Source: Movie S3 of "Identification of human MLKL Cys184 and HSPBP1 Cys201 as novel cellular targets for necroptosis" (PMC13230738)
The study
The authors work on necroptosis, a regulated, caspase-independent form of cell death. They test the plant compound parthenolide and synthetic derivatives in human and mouse cells and look for the proteins these compounds bind.

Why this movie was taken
It is the TSZ-only comparison for a companion movie of cells pretreated with a derivative, PTL-11. Human colon cancer HT-29 cells received TSZ (TNFα, SM164 and z-VAD-FMK), the combination used here to trigger necroptosis, without PTL-11. It is a single-panel greyscale view from a live-cell super-resolution panoramic microscope (MH-HoliView), at 37 °C and 5% CO2. No dye or fluorescent marker is mentioned, and the paper does not say what the bright and dark features are. Images were taken every 5 min, timed from TNF addition; the printed clock, read as hours:minutes, runs from 00:00 to 07:00. Scale bar 10 µm.

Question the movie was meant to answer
Does the appearance of HT-29 cells change after TSZ, and if so how, when, and in which cells?

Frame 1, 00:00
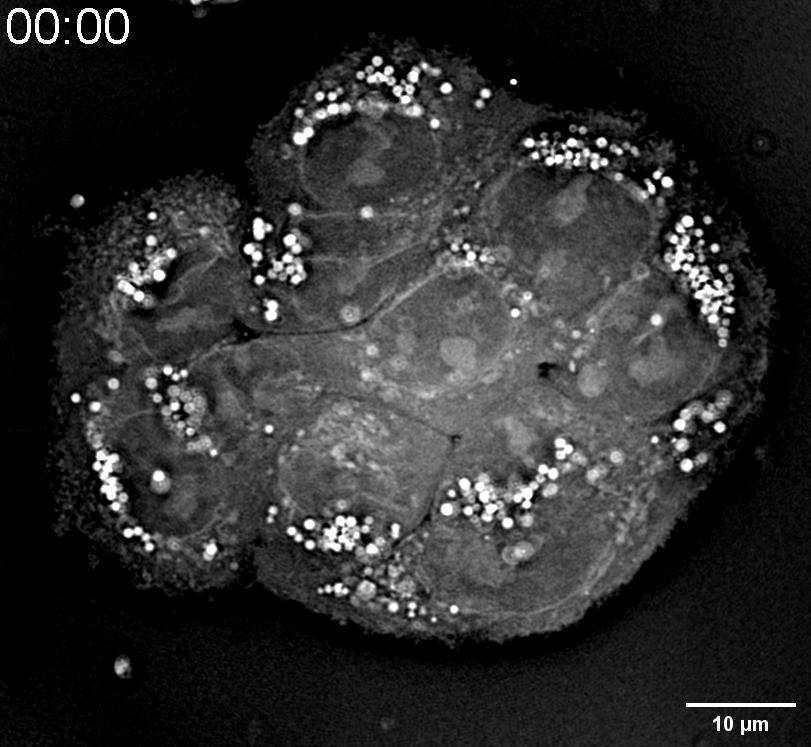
These HT-29 colon cancer cells grow as a cohesive epithelial island, about eleven cells pressed together along shared borders, with a thin, ragged lamella facing the open substrate. Normally, TNFα binding to TNFR1 leads mainly to survival signalling, because cIAP ubiquitin ligases hold RIPK1 in a pro-survival complex and caspase-8 restrains the necroptotic branch. TSZ removes both brakes: SM164 depletes the cIAPs and z-VAD blocks caspases. In other work, RIPK1 and RIPK3 then assemble and RIPK3 phosphorylates MLKL, which oligomerises and permeabilises the plasma membrane, so that cells swell and lyse. The movie asks whether and when these cells take that route; none of these proteins is visible here.

At the clock's zero the cells look intact. Their nuclei keep smooth envelopes and paler nucleoli inside, the cytoplasm is finely textured, and neighbours meet closely, with only narrow clefts where several cells join. Compact, very bright spheres about 1 µm across cluster beside nuclei and toward the island's outer edge; they are probably lipid droplets, since contrast without a label likely follows refractive index, though dense endolysosomes could contribute. Fine threads and grains near some nuclei may be mitochondria. No cell shows ballooning, blebbing or emptied cytoplasm, so this is the baseline for each cell.

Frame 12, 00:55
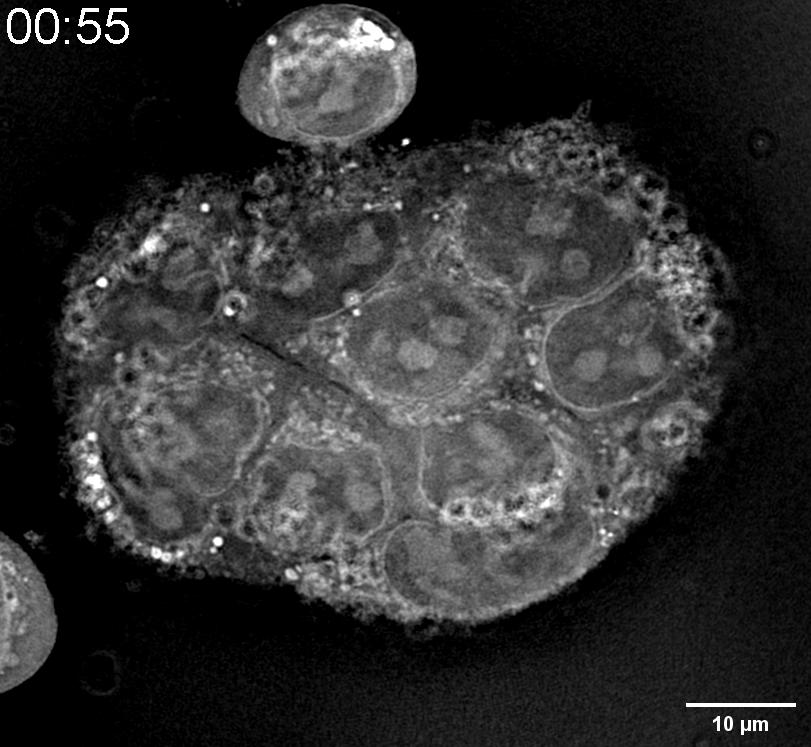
One cell at the island's margin blebs, pulls out of the epithelium and rounds up, while the rest stay together. Small pale protrusions stand off its free edge at 00:35. By 00:40 it has let go of the substrate and a smooth, organelle-poor rim lies around its nucleus and spheres. That rim then draws in: the body narrows from about 19 µm to 16 µm by 00:55, when it touches the island only at its base. The membrane has probably lifted off the cortex for a few minutes and been pulled back, which suits a contracting, still intact cell. Its nuclear envelope and nucleolus persist, which argues against mitotic rounding. Lost adhesion with actomyosin contraction is a likely cause; whether TSZ drove it is open. A second rounded cell has drifted or moved in from outside the field.

In the remaining cells, the compact spheres gradually give way to hollow, dark-centred rings, mostly between 00:10 and 00:30. A drift of the focal plane is the likeliest reason, because a stationary speck outside the island turns into a widening ring over the same minutes, so vesicle swelling is not shown. Nuclei and borders remain intact, so no cell has visibly lysed.

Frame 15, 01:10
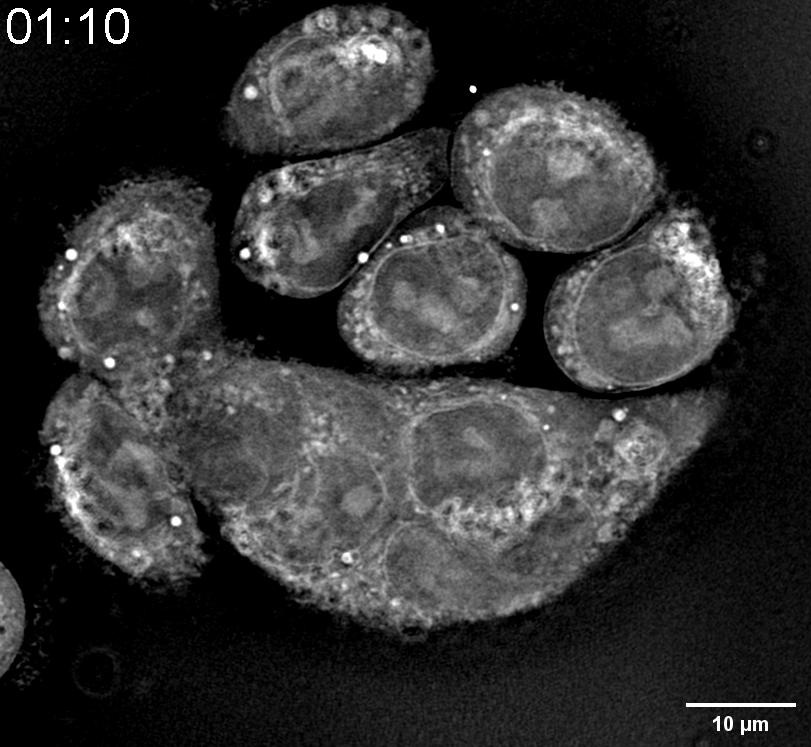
The island comes apart: its cells lose hold of one another and pull in, so the rounding seen earlier in one cell now looks like the first case of a wider response. A cleft already present at 00:55 along the central cell widens by 01:00. Most of the separation follows by 01:05, and at 01:10 four cells stand apart or nearly so with compact, smoother outlines, two more are splitting off at the island's flank, and a lower group still coheres.

Weakened cadherin junctions combined with actomyosin contraction would open gaps this quickly. TNF signalling can loosen epithelial junctions in other work, but TSZ as the cause is an inference here, and light stress is also possible. Nuclear envelopes, nucleoli and textured cytoplasm persist in the detached cells, so this is retraction without visible lysis or ballooning. Solid bright spheres reappear along several cell edges, weakening the earlier idea of lasting vesicle swelling.

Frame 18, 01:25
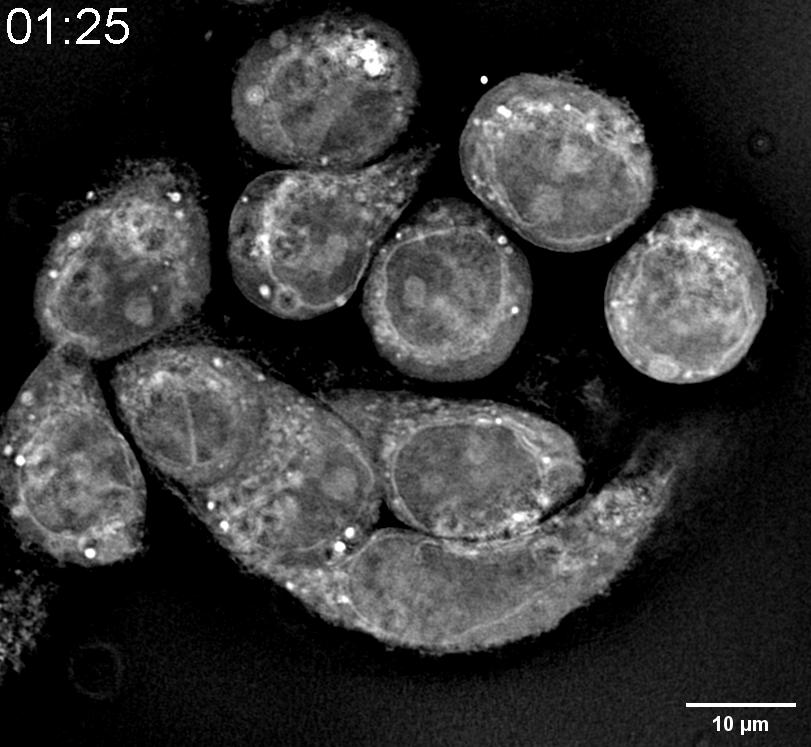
The loss of cohesion now reaches the lower group, which had been the last intact part of the island. Its left edge pulls free of the two flanking cells by 01:20. By 01:25 a cleft opens inward from the free margin, between the central cell and the crescent-shaped cell beneath it, though some contacts persist. The cell beyond the group's tapered end rounds into a nearly smooth sphere, and faint threads on the vacated substrate are probably retraction fibres or adhesion remnants.

One nucleus in the lower group develops a sharp line across it from 01:15, probably an envelope fold formed as spreading tension falls; it need not mean damage. Envelopes and textured cytoplasm persist, so rounding still precedes any visible lysis in the island. At the field's edge, the smooth rounded cell from outside the island is replaced between 01:15 and 01:20 by a granular, vesicle-filled patch at the same place, still there at 01:25. That cell has probably lysed, which would make it the first in view, although only its margin is visible.

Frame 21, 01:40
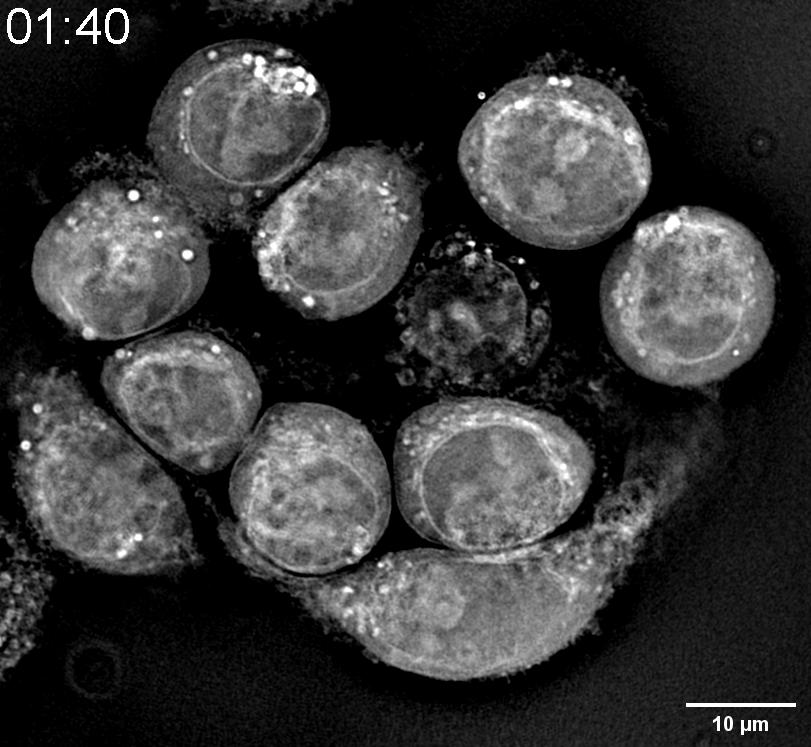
The first cell in the island visibly lyses: the rounded cell at its centre is intact at 01:30, then has lost most of its cytoplasmic contrast by 01:35. Because unlabelled contrast probably follows refractive index, this fits sudden leakage of soluble protein through a permeabilised plasma membrane. A dim nucleus with clumpy bright material remains, ringed by hollow vesicles, probably swollen mitochondria or fragmented ER, and a few bright spheres. The cell hardly widened beforehand, but a smooth, organelle-poor rim grew from one side at 01:15 to most of its circumference by 01:30, so the membrane may already have been lifting off the cortex. Swelling could also have occurred between frames. The nucleus does not break into apoptotic fragments, so the collapse fits MLKL-driven necroptosis, but other necrotic death, including light damage, remains possible.

Its neighbours keep dense cytoplasm, so cells in the same dish are not lysing in step. In the lower group, two overlapping cells separate and round by 01:35, leaving the crescent-shaped cell still spread. The line across one nucleus fades by 01:40, supporting a reversible envelope fold.

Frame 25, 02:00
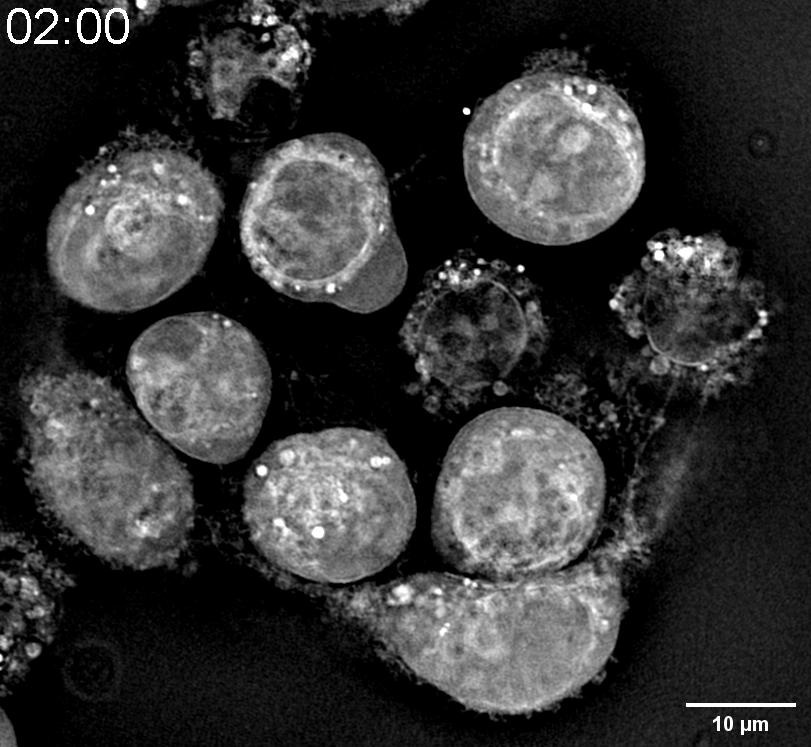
Lysis spreads to two more cells, and both lose most of their cytoplasmic contrast between 01:40 and 01:45: the upper cell with the large sphere cluster and the rounded cell on the island's far flank. Each leaves a dim nucleus ringed by vesicles and bright spheres, like the first. The flank cell gave a warning: from 01:30 to 01:40 it widened by about 1 µm inside a new, smooth, organelle-poor rim, as modest water entry would produce. The upper cell has a clear pocket at 01:40 but no measurable growth. Rupture itself took less than one 5 min interval in both, while the preceding commitment varies between cells. The repeated pattern strengthens the case for necroptosis but does not identify MLKL. Bright spheres outlasting the cytosol would suit lipid droplets.

Beside the upper corpse, one cell still holds dense cytoplasm but blebs: smooth, organelle-poor bulges come and go at different sites from 01:45, two by 01:55 and one large one at 02:00. The membrane has probably peeled off the cortex and filled with cytosol under pressure; the bulge's retained contrast argues against gross leakage. In the lower group, a rounded cell also gains a broad clear pocket on one flank at 01:45 that shrinks by 02:00, so blebbing is not confined to one cell.

The crescent-shaped cell draws in its tail.

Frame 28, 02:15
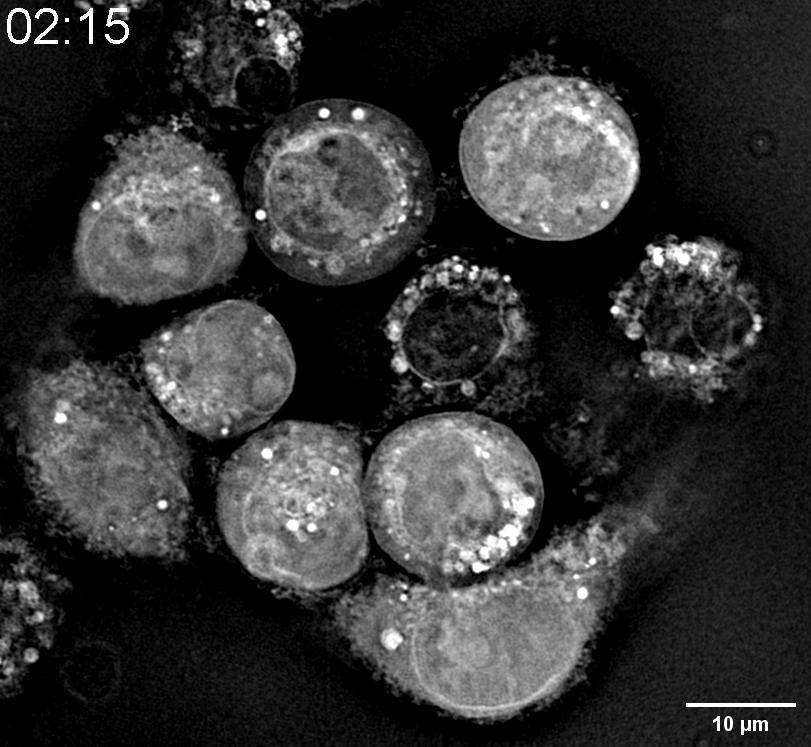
The blebbing cell beside the upper corpse now balloons: by 02:05 its single bulge has given way to a broad, organelle-poor rim around the whole cell. Its diameter rises from roughly 15 µm, excluding the bulge, to about 17 µm by 02:15. Most of the expansion comes in the first 5 min, and the rim then keeps dimming. Water has probably followed ions inward, diluting the cytosol and lifting the membrane away from the nucleus and clustered organelles. Some protein leakage may add to the dimming, but the sharp, smooth outline shows that the cell has not collapsed. This is the first pronounced oncotic swelling here, as expected of MLKL-driven necroptosis though not specific to it, and it lasts at least 10 min, so ballooning need not be too brief to catch. In other work on HT-29 necroptosis, membrane protrusions likewise became fewer as cells swelled toward death (PMC7305196).

The existing corpses keep emptying: the central nucleus loses its internal material but keeps its envelope, suggesting continued nuclear leakage or chromatin dispersal. The lower cells remain dense. One carries a thin clear rim from 02:05, then moves about 6 µm by 02:15 as many bright spheres come into view, so it has probably rolled.

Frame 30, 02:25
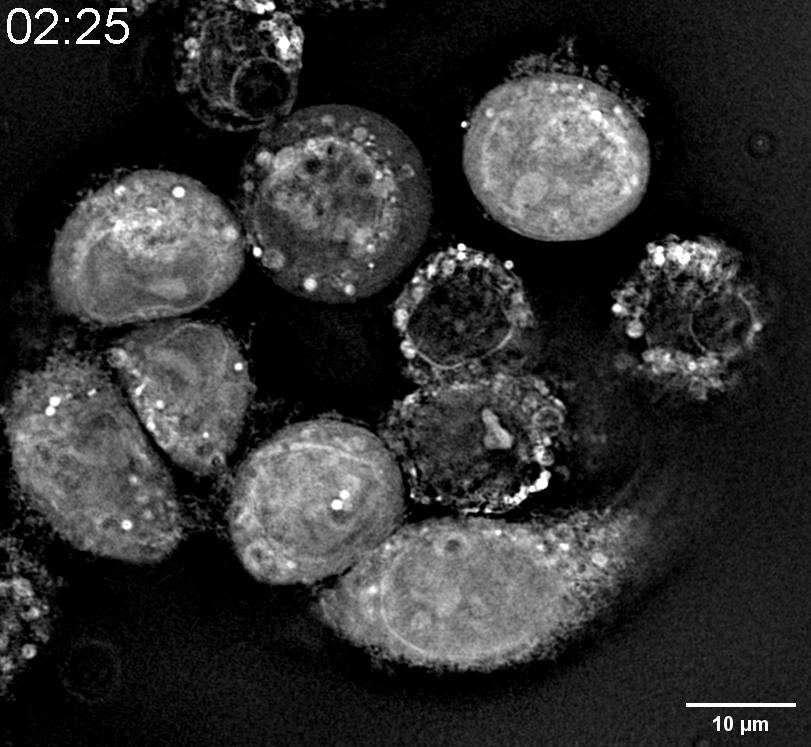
The lower group loses its first cell to lysis, and this one gave a long, fluctuating warning. The rounded cell with the sphere cluster, which had shown clear pockets and rims on and off since 01:45, has a pale, organelle-poor rim at 02:20, widest toward the central corpse, with only slight growth in diameter. By 02:25 it has lost its smooth outline and most cytoplasmic and nuclear contrast. Modest water entry probably preceded rupture and loss of soluble protein. A dense, lobed body remains where the nucleolus lay, as expected if its RNA–protein matrix resists washing out.

The ballooned cell, by contrast, stays smooth-edged at about 17–18 µm, so swelling to this size does not force immediate rupture; membrane repair or limited permeability could delay it.

The crescent-shaped cell shortens into a dense oval. On the opposite flank, a small round cell becomes wedge-shaped against its neighbour after 02:20 without lysing, through contractility or passive shifting.

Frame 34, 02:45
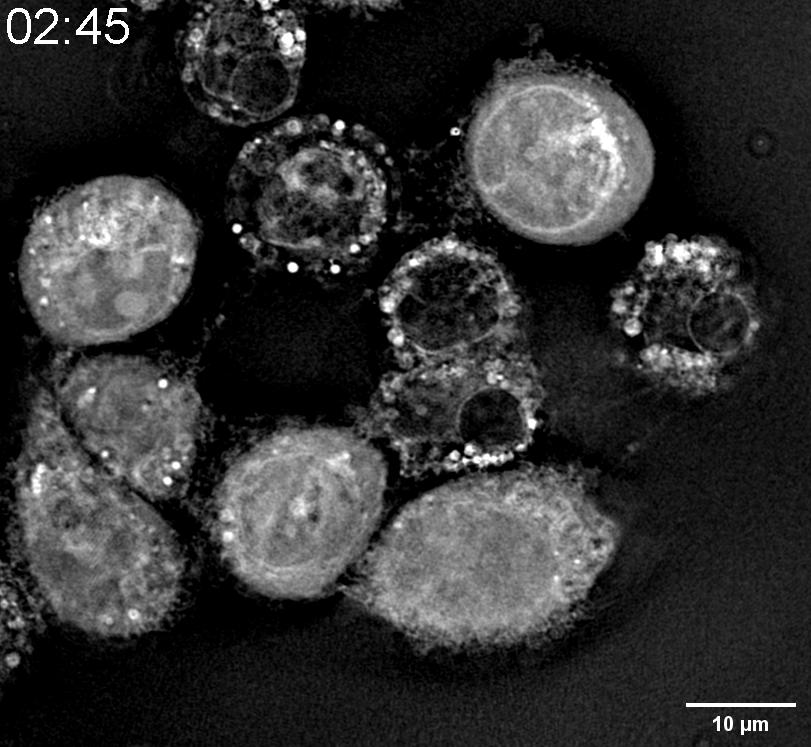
The ballooned cell finally ruptures: smooth-edged at 02:25, it has lost nearly all its cytoplasmic contrast by 02:30, after at least 20 min of swelling. The faint remnant is narrower, roughly 15 µm instead of 17, with clumped material inside a persistent nuclear envelope and bright spheres scattered around it. Loss of trapped water and protein through a failed membrane would explain both changes. Swelling in this cell therefore delayed lysis without preventing it, while the final leak still took less than one interval.

In the lower corpse, the dense body fades by about 02:35, so the earlier idea that it resists washing out now looks weak, though it may have left focus. A round, empty compartment about 6 µm across becomes distinct by 02:45. Similar ones in the upper and far-flank corpses may be vacuoles, perhaps dilated ER or nuclear envelope, rather than whole nuclei.

Six cells remain dense. The crescent-shaped one has withdrawn most of its tail. The large upper-flank cell has a smooth, organelle-poor rim that is broad by 02:40; narrower clear margins had come and gone on different sides of it since about 01:40, without lasting enlargement, so this need not be progressive swelling.

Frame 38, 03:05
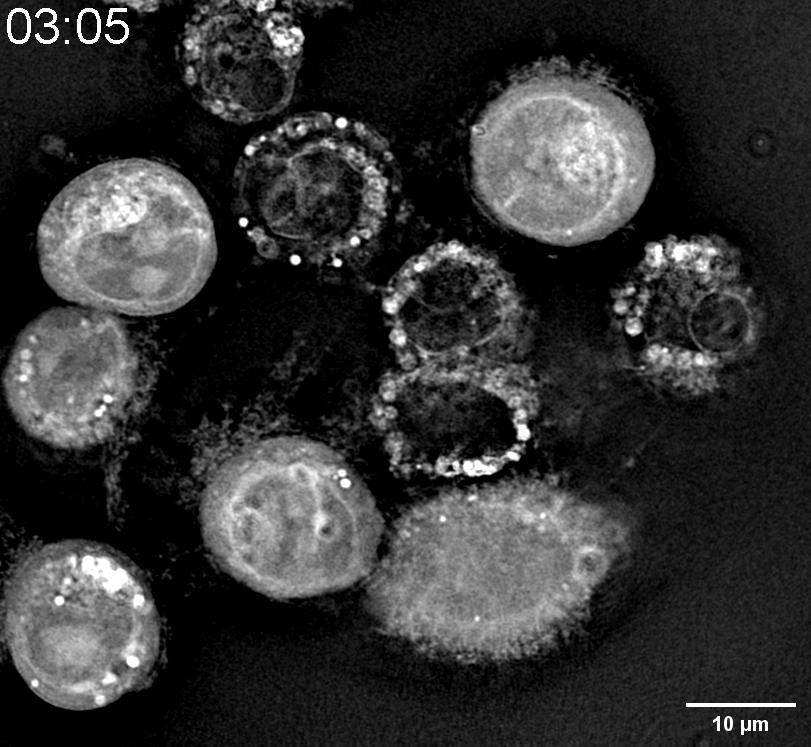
The last cohesive cells on the island's far side separate, with no new lysis: all six dense cells still keep theirs. At 02:45 an arm of cytoplasm ran from the lowest of these three cells past its small neighbour toward the cell above. It thins to a narrow strand by 02:55 and is gone by 03:05, as the lowest cell recoils to leave a gap of about 8 µm. That final jump suggests contractile tension released when the last attachment failed. The detached cells round up, and fibrous remnants mark the vacated substrate. Detachment therefore does not lead to lysis on a fixed schedule.

In the cell above, the nucleus becomes clearly indented around clustered organelles, perhaps because it deforms as spreading is lost. The large upper-flank cell keeps its rim but stays about 16–17 µm wide, so its suspected swelling has not advanced.

In the lower corpse, the round compartment loses its boundary after 02:45 and opens into a wider dark cavity, suggesting that internal membranes continue to break down after lysis.

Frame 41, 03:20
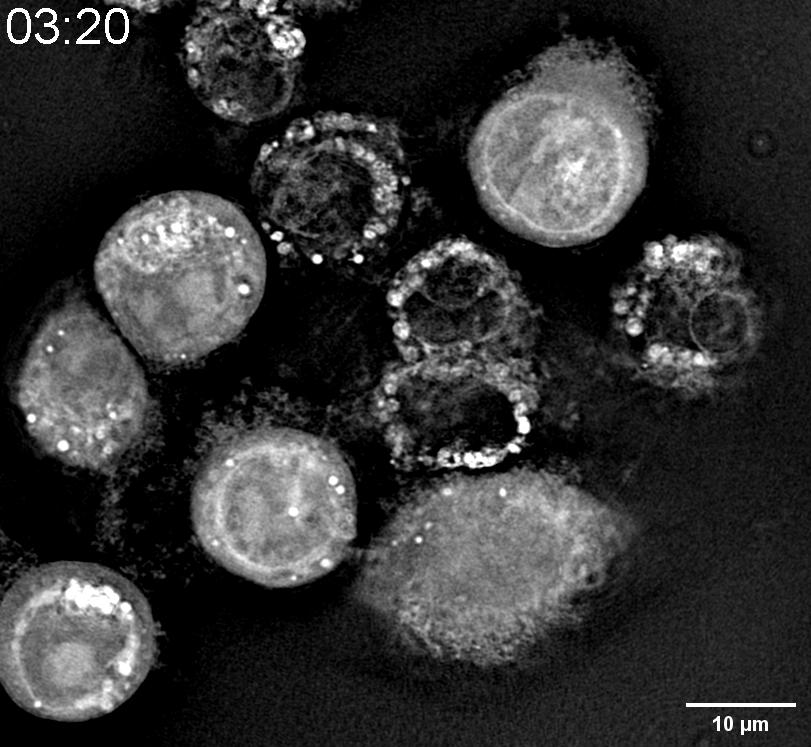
The six surviving cells still keep their dense cytoplasm, so for 50 minutes after the last rupture no further cell lyses. This supports commitment varying between cells, although some may be resistant. Detached cells meanwhile become mobile: the cell with the indented nucleus shifts about 6 µm toward the upper corpse, fastest between 03:10 and 03:15, and its small neighbour turns teardrop-shaped against it. The corpse shifts about 1.5 µm in that same step while other corpses stay put, so it was probably pushed or dragged rather than carried by stage drift. With few attachments, weak contractility or medium flow could move such cells. The indentation softens as spheres come into view, suggesting that the cell has also rolled.

The lower rounded cell pulls away from the former crescent, leaving only a faint thread between them by 03:20. The large upper-flank cell abruptly extends a grainy, rough-edged lobe at 03:20; renewed spreading or body tilt fits better than a smooth pressure bleb, but one frame cannot decide.

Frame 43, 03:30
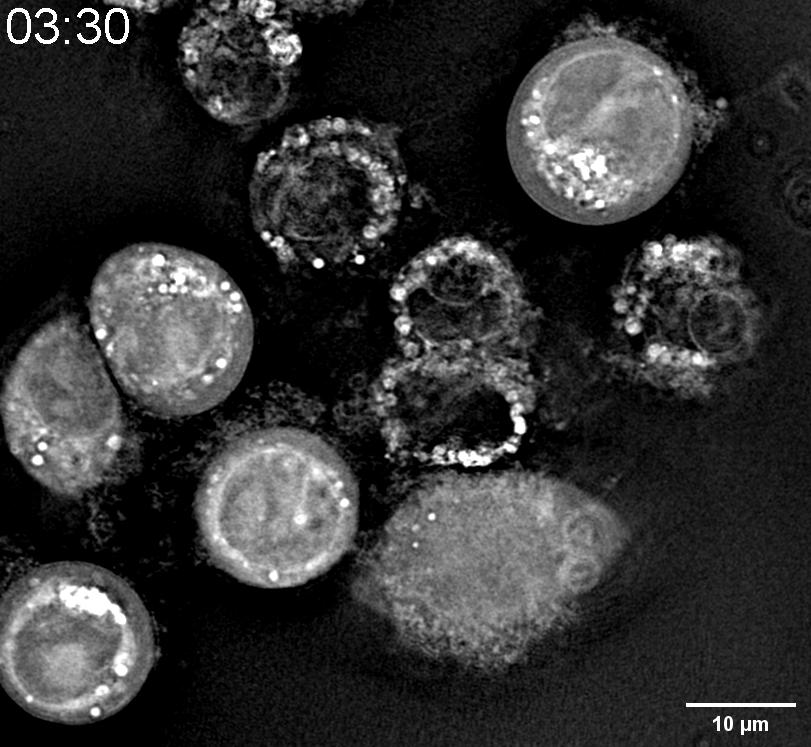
Rounded, weakly anchored survivors keep moving, and none of the six visibly lyses, so it is now an hour since the last rupture. The large upper-flank cell moves about 5 µm toward its grainy lobe. By 03:25 it is a smooth sphere with only a ragged fringe beyond it, so the lobe was probably an attached patch exposed by body tilt rather than lasting renewed spreading. Its sphere cluster comes into view off-centre by 03:30, suggesting rolling. A clear, organelle-poor rim surrounds the cell and has lost about a quarter of its contrast since 03:15. At roughly 17 µm the cell is only marginally wider than before, so slight water entry and dilution are probable, although rolling could contribute.

The cell with the formerly indented nucleus reverses course, moving about 5 µm away from the upper corpse and flattening against its small neighbour. Passive rolling or medium flow fits such reversals better than directed migration. It too shows a paler rim on its far side by 03:30.

The thread joining the lower rounded cell to the former crescent is gone by 03:25. Rings about 3 µm wide at the crescent's tapered end could be vacuoles, small blebs or out-of-focus spheres.

